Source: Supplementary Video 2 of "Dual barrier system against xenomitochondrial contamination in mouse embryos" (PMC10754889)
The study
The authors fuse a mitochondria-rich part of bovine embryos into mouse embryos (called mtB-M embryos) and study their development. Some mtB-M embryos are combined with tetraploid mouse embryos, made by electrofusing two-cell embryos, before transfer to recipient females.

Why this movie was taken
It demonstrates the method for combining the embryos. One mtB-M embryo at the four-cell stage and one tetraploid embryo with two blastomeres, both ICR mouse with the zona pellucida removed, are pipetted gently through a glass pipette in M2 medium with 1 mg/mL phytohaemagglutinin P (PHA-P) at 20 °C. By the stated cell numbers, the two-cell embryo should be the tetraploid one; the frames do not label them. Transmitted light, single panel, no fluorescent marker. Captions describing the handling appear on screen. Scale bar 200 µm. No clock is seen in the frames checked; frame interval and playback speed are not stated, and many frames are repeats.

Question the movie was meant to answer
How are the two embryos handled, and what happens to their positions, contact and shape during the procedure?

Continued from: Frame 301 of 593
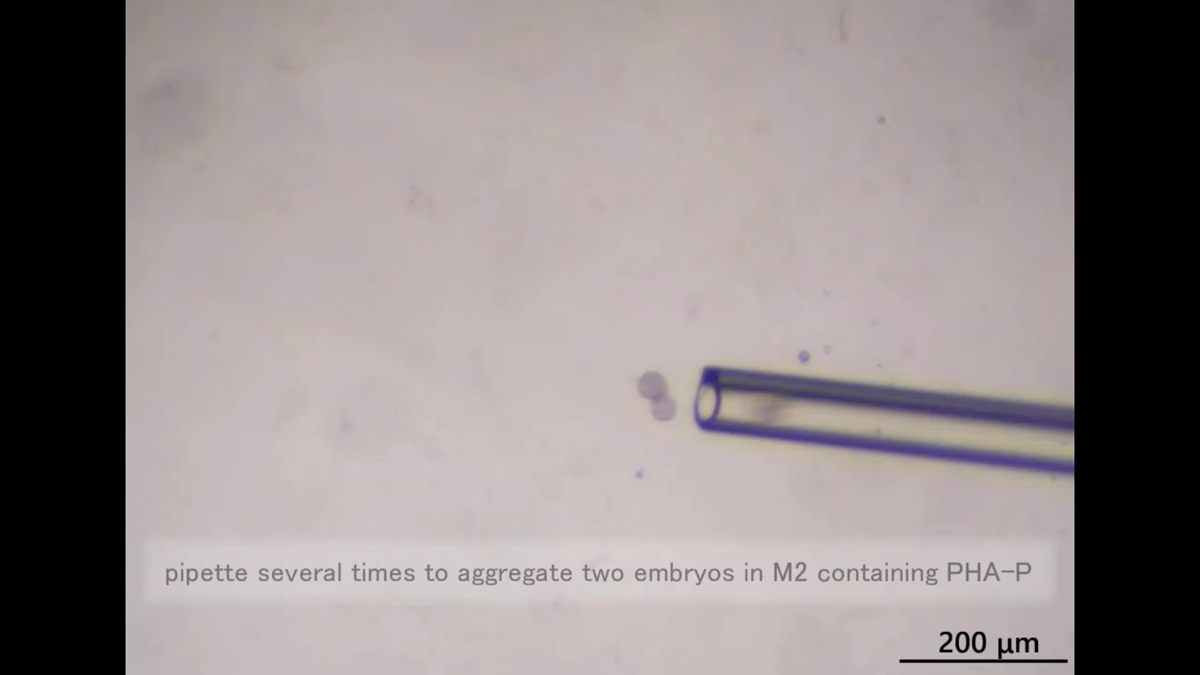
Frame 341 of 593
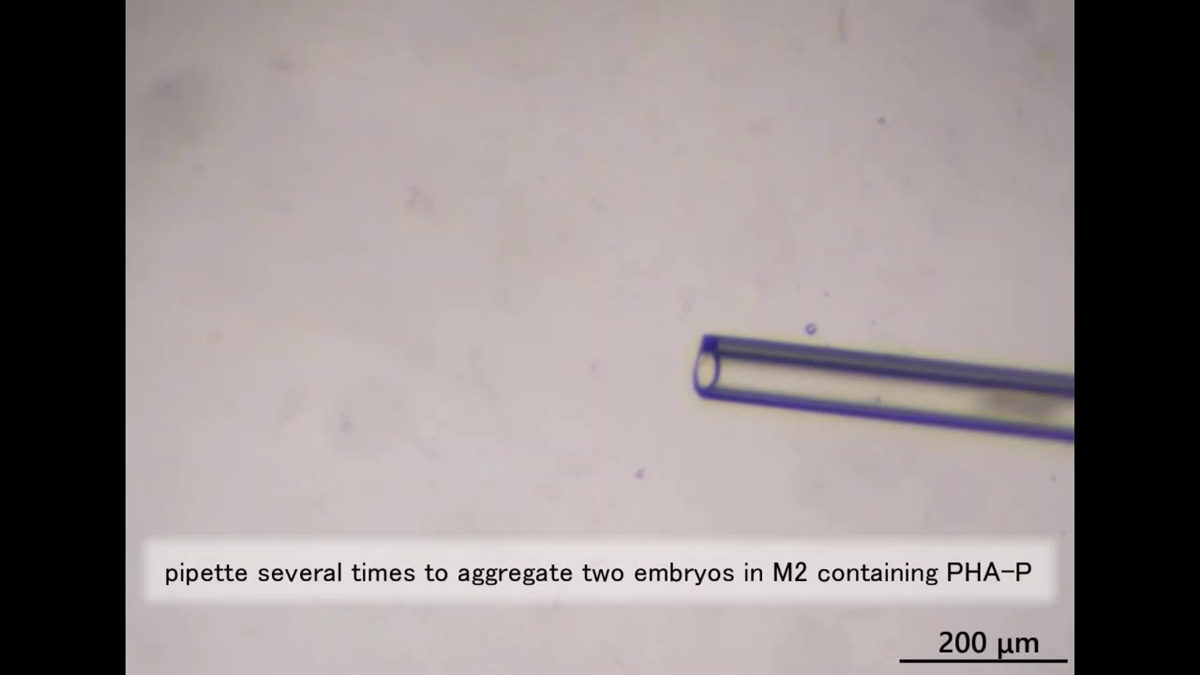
The two embryos are now being brought together, and another cycle through the pipette begins. The mtB-M embryo emerges second as a compact cluster with all four cells visible, coming to rest beside the tetraploid pair, with the two embryos touching or nearly so. Both then leave the medium as the mouth reaches the mtB-M cluster, so they were probably drawn up again, the nearer mtB-M embryo perhaps first.

The bore is clear at first, then a blurred mass about 90 µm long appears 330 µm or more from the mouth, so flow has probably reversed to bring cells back. That is roughly twice the length of the mtB-M mass seen alone in the glass, which fits both embryos lying end to end. Such contact would let PHA-P bridge their surfaces, but confinement alone could hold them together.

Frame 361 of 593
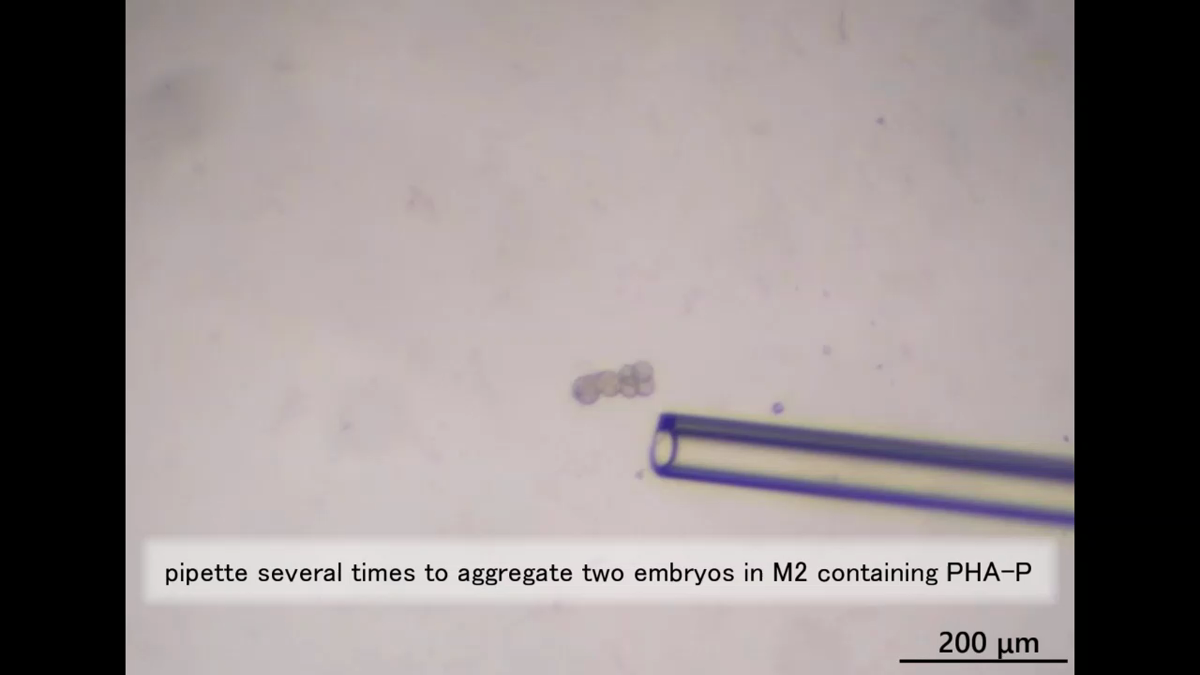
The two embryos now emerge as one end-to-end chain, the first good sign in this movie that PHA-P may be holding them together. The tetraploid pair leads, and the four-cell mtB-M cluster follows, abutting one tetraploid blastomere. All six cells are visible and the bore is clear, so no cell appears to have been lost. The chain's length, about 100 µm, supports reading the earlier 90 µm mass as both embryos. Tetraploid-first release also fits the mtB-M embryo having been drawn in first.

As the pipette pulls aside, the chain drifts only about 10 µm and keeps its order and orientation, unlike the earlier separate release. Pressing in the narrow column probably gave the lectin enough membrane contact to bridge. Still, little force now pulls on the join, so close placement without binding remains possible. The cells remain rounded with distinct outlines, so contact has increased without compaction or visible cell fusion.

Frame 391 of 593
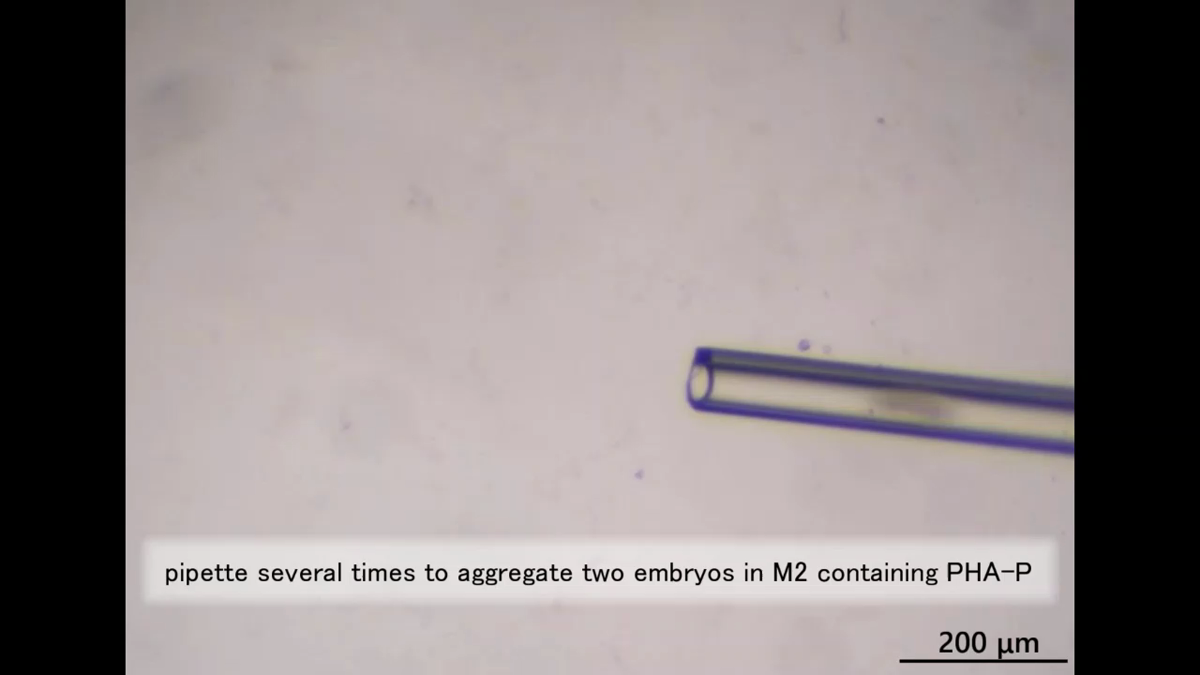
The two embryos are drawn back in and pass through the pipette again, apparently as one chain, which modestly strengthens the case that PHA-P has begun to hold them together. A continuous blurred mass straddles the mouth during uptake, probably led by the mtB-M end that lay nearest. Flow accelerates into such an opening, so it should pull the leading embryo away from the trailing one, yet no blastomere is left behind in the medium.

The chain then goes beyond the visible bore, at least 400 µm deep, and a mass reappears about 200 µm from the mouth, so flow has reversed. At roughly 100 µm, it matches the chain's earlier length, with no clear gap opening between the embryos. Each reversal probably presses their membranes together and gives the lectin more glycans to cross-link. Suction could still carry two unbound embryos in succession, and motion blur could hide a small gap, so renewed release is the better test.

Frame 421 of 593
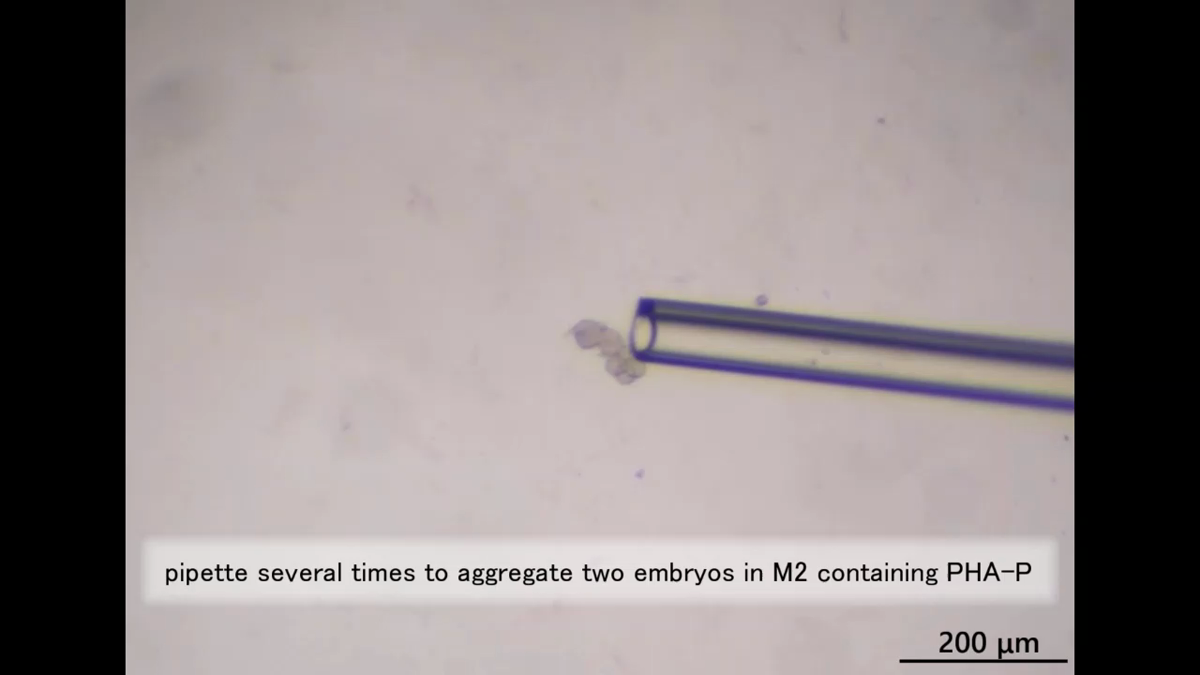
The two embryos leave the pipette together as one chain about 100–110 µm long and now move as a unit, the strongest sign so far that PHA-P is bridging their surfaces. The larger, probably tetraploid, cells lie farthest from the mouth, with the smaller mtB-M cells behind, so the order survives another passage. After release, the chain swings by roughly 20° without breaking. As the mouth closes in, the chain swings back and shifts by about 25 µm; the end near the glass moves most, yet the far end follows.

Drag from the moving glass, suction or direct contact could supply this force. Fluid could also carry two merely touching embryos this way, so lectin binding is likely but not proven. The blastomeres kept rounded outlines after release, so the embryos have aggregated without visible compaction or fusion. The pointed far end now seen is probably motion smear rather than a cell protrusion. Overlap prevents a full count of six cells, but none is visibly detached.

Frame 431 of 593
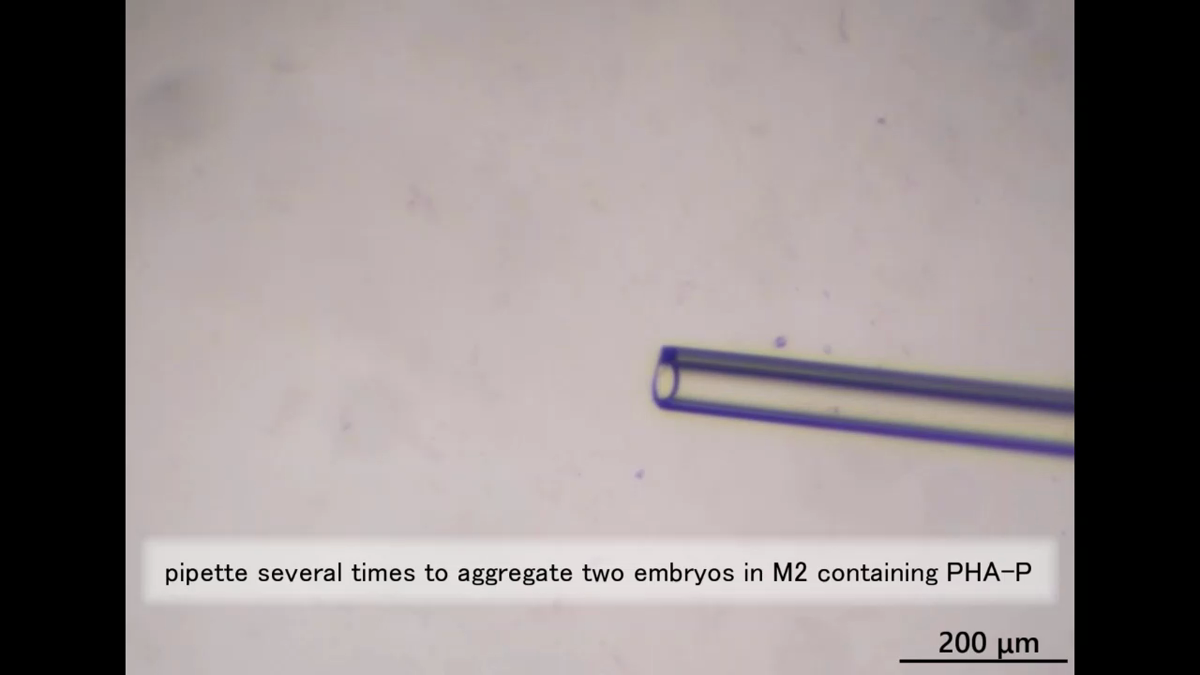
Both embryos have probably been drawn back into the pipette together, beginning another passage. The chain that lay against the mouth is gone from the open medium, and neither an embryo nor a loose blastomere remains there. About 480 µm of bore is also clear, so the embryos are most likely farther up the glass, and suction has carried them more than four times their own joined length. The last swing of the chain toward the mouth may therefore have been the start of uptake, with the nearer mtB-M end probably entering first.

That nothing was left behind fits PHA-P bridging and intact contacts within each embryo. It is weak evidence, however, because uptake itself is not shown and strong suction could collect two unbound embryos in quick succession. While they are hidden, neither their contact nor their shape can be judged; whether they come out joined again will be more telling.

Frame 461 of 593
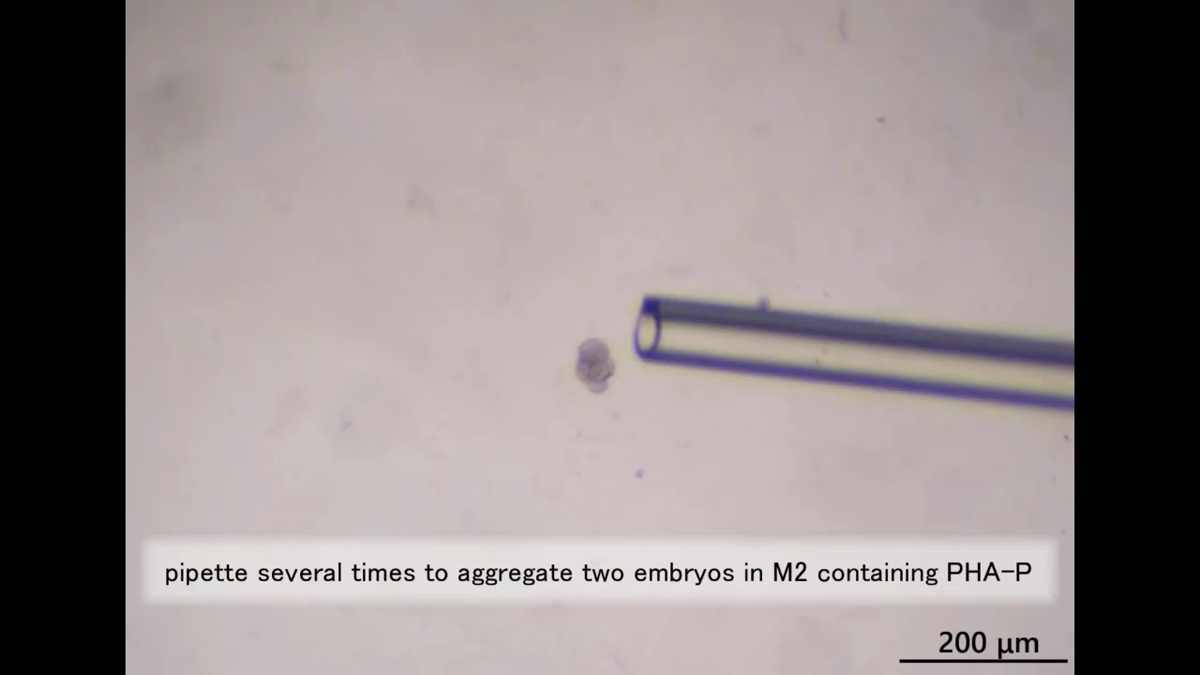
Both embryos have come out of the pipette together, repacked from a chain into a compact cluster. It measures about 70 by 50 µm, against 100–110 µm long before uptake, yet it blocks nearly as much light as the whole chain did, and about twice what either embryo blocked alone. The cells have therefore been stacked in depth and not lost, as the dark, overlapping centre also suggests. One lobe is about 33–37 µm across, the size of a tetraploid blastomere, while another is near the 25 µm of an mtB-M cell, so both embryos are very probably present even though six separate outlines cannot be counted. Flow probably folded them against each other while they were hidden, giving PHA-P a broader contact area to bridge.

As the mouth then advances about 70 µm, the cluster moves roughly 50 µm ahead of it and turns by about 40°, probably carried by displaced or expelled fluid. It does so without shedding a cell, and its small lobe stays attached. Rounded outlines persist at its edges, so the compactness probably reflects rearranged cells rather than true compaction, which needs E-cadherin-dependent flattening.

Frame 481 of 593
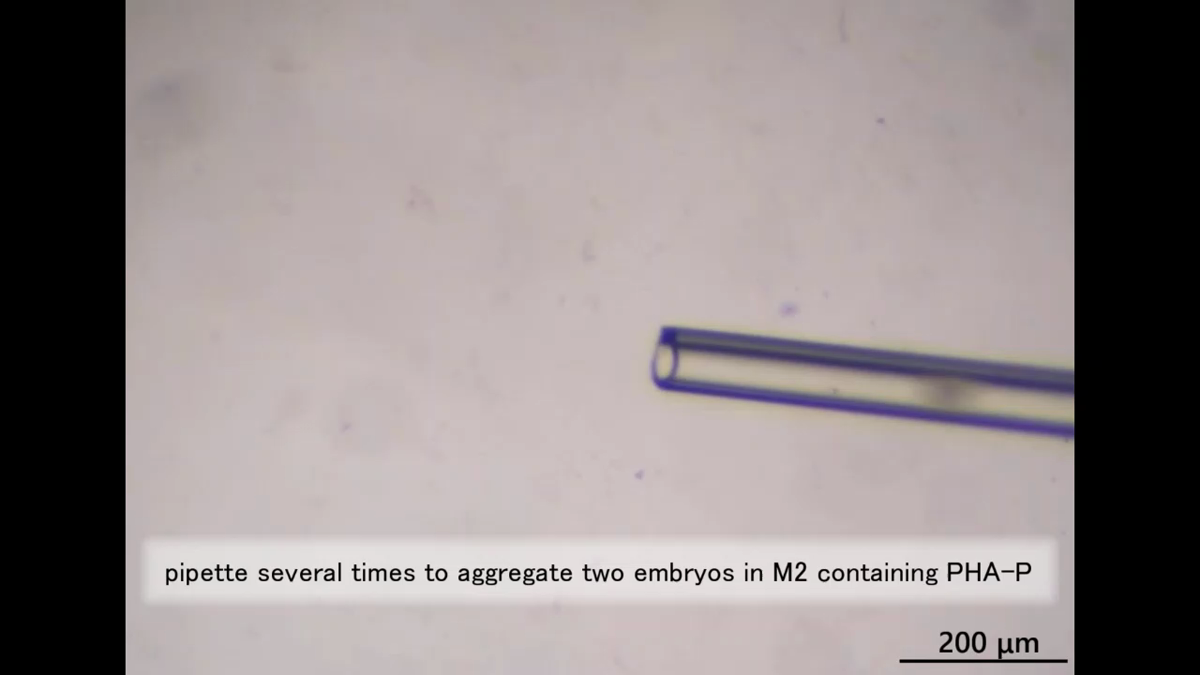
The cell cluster has been drawn back into the pipette as one body, and inward flow is still carrying it deeper. The mass goes from about 235 to 340 µm behind the mouth while the glass itself retreats only slightly, and no cell stays behind in the medium.

The mass is roughly 65–80 µm long, allowing for blur. That resembles the cluster just before uptake and is shorter than the 100–110 µm chain, so the shape change seen outside persists in the bore. Since both embryos were very probably in that cluster, they now seem packed side by side, giving PHA-P more membrane to bridge than the end-to-end chain did. Confinement in so narrow a channel would tend to stretch a loose group lengthwise, so staying short fits firm attachment, though weakly.

No second mass shows in the visible bore, as expected if the embryos entered joined, although six cells cannot be counted through the glass.

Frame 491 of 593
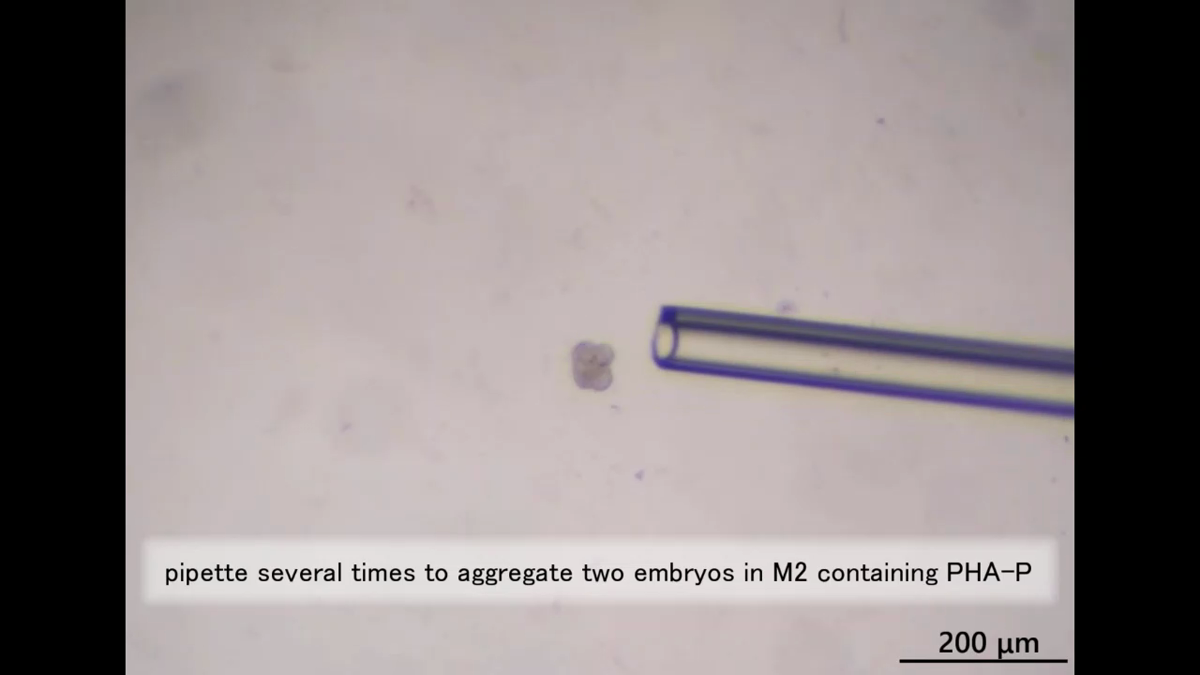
The cell cluster has survived another passage: flow must have reversed, and it now lies in open medium about 50 µm beyond the mouth. It measures roughly 65 by 55 µm, so it has kept the compact form seen before uptake instead of returning to the 100–110 µm chain. At least four rounded lobes ring its edge, too many for the two-cell tetraploid embryo alone, and the cluster blocks about as much light as the six-cell chain did, twice what the mtB-M embryo blocked by itself. Both embryos are therefore very probably still in it, with cells stacked in depth.

No loose blastomere is visible, and about 490 µm of bore is now clear, which agrees that nothing was lost on the way. Holding together through a reversal of flow makes PHA-P bridging across the broader contact likely. The clefts between lobes remain distinct, so the cells show neither compaction nor fusion: cortical tension still rounds them, and adhesion has mainly changed how they are packed.

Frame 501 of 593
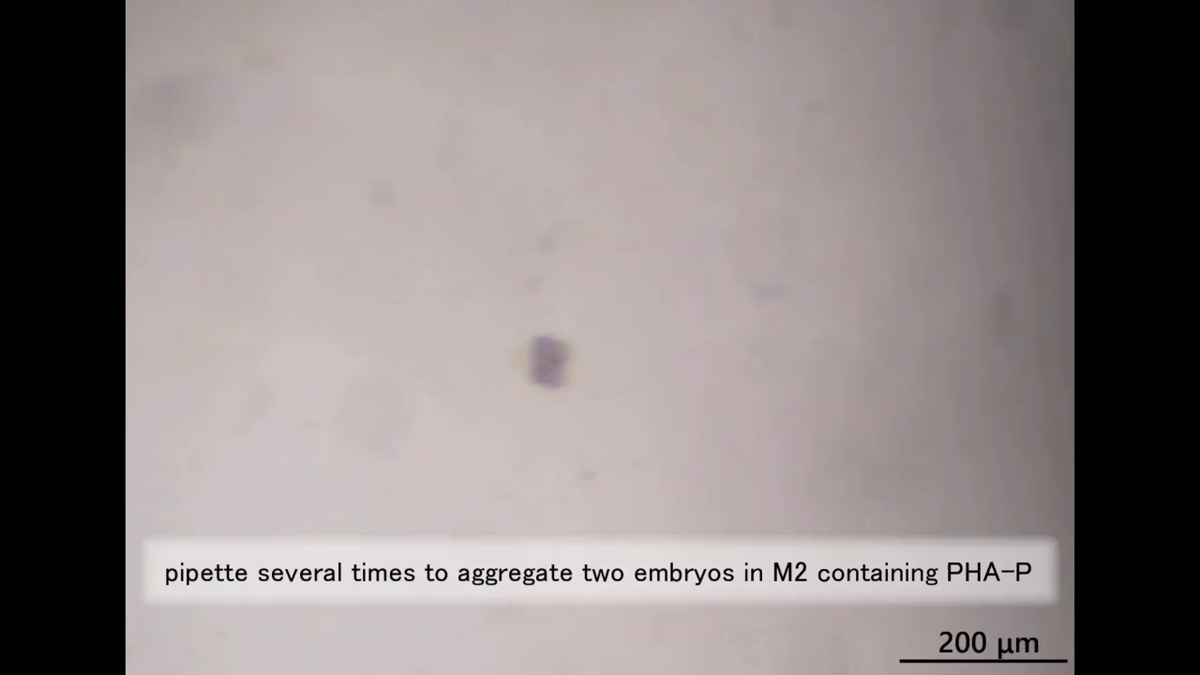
The cell cluster stays together as one body after the pipette withdraws, so neither glass nor confinement is now holding its cells in place. It remains roughly 55 by 70 µm once blur is allowed for, about its previous size, and no blastomere is left apart in the medium. That fits stable cell contacts, probably strengthened by PHA-P bridging, although still medium puts little load on them.

The cluster lies about 50 µm from its former place, but a nearby speck shifts by a similar amount, so most of this displacement is probably movement of the dish or view. Its lobes have blurred together, as have the surrounding specks; this is loss of focus and not evidence of compaction or fusion.

Even out of focus, the cluster still blocks much more light than either embryo did alone, so the withdrawing glass has probably carried neither embryo away.

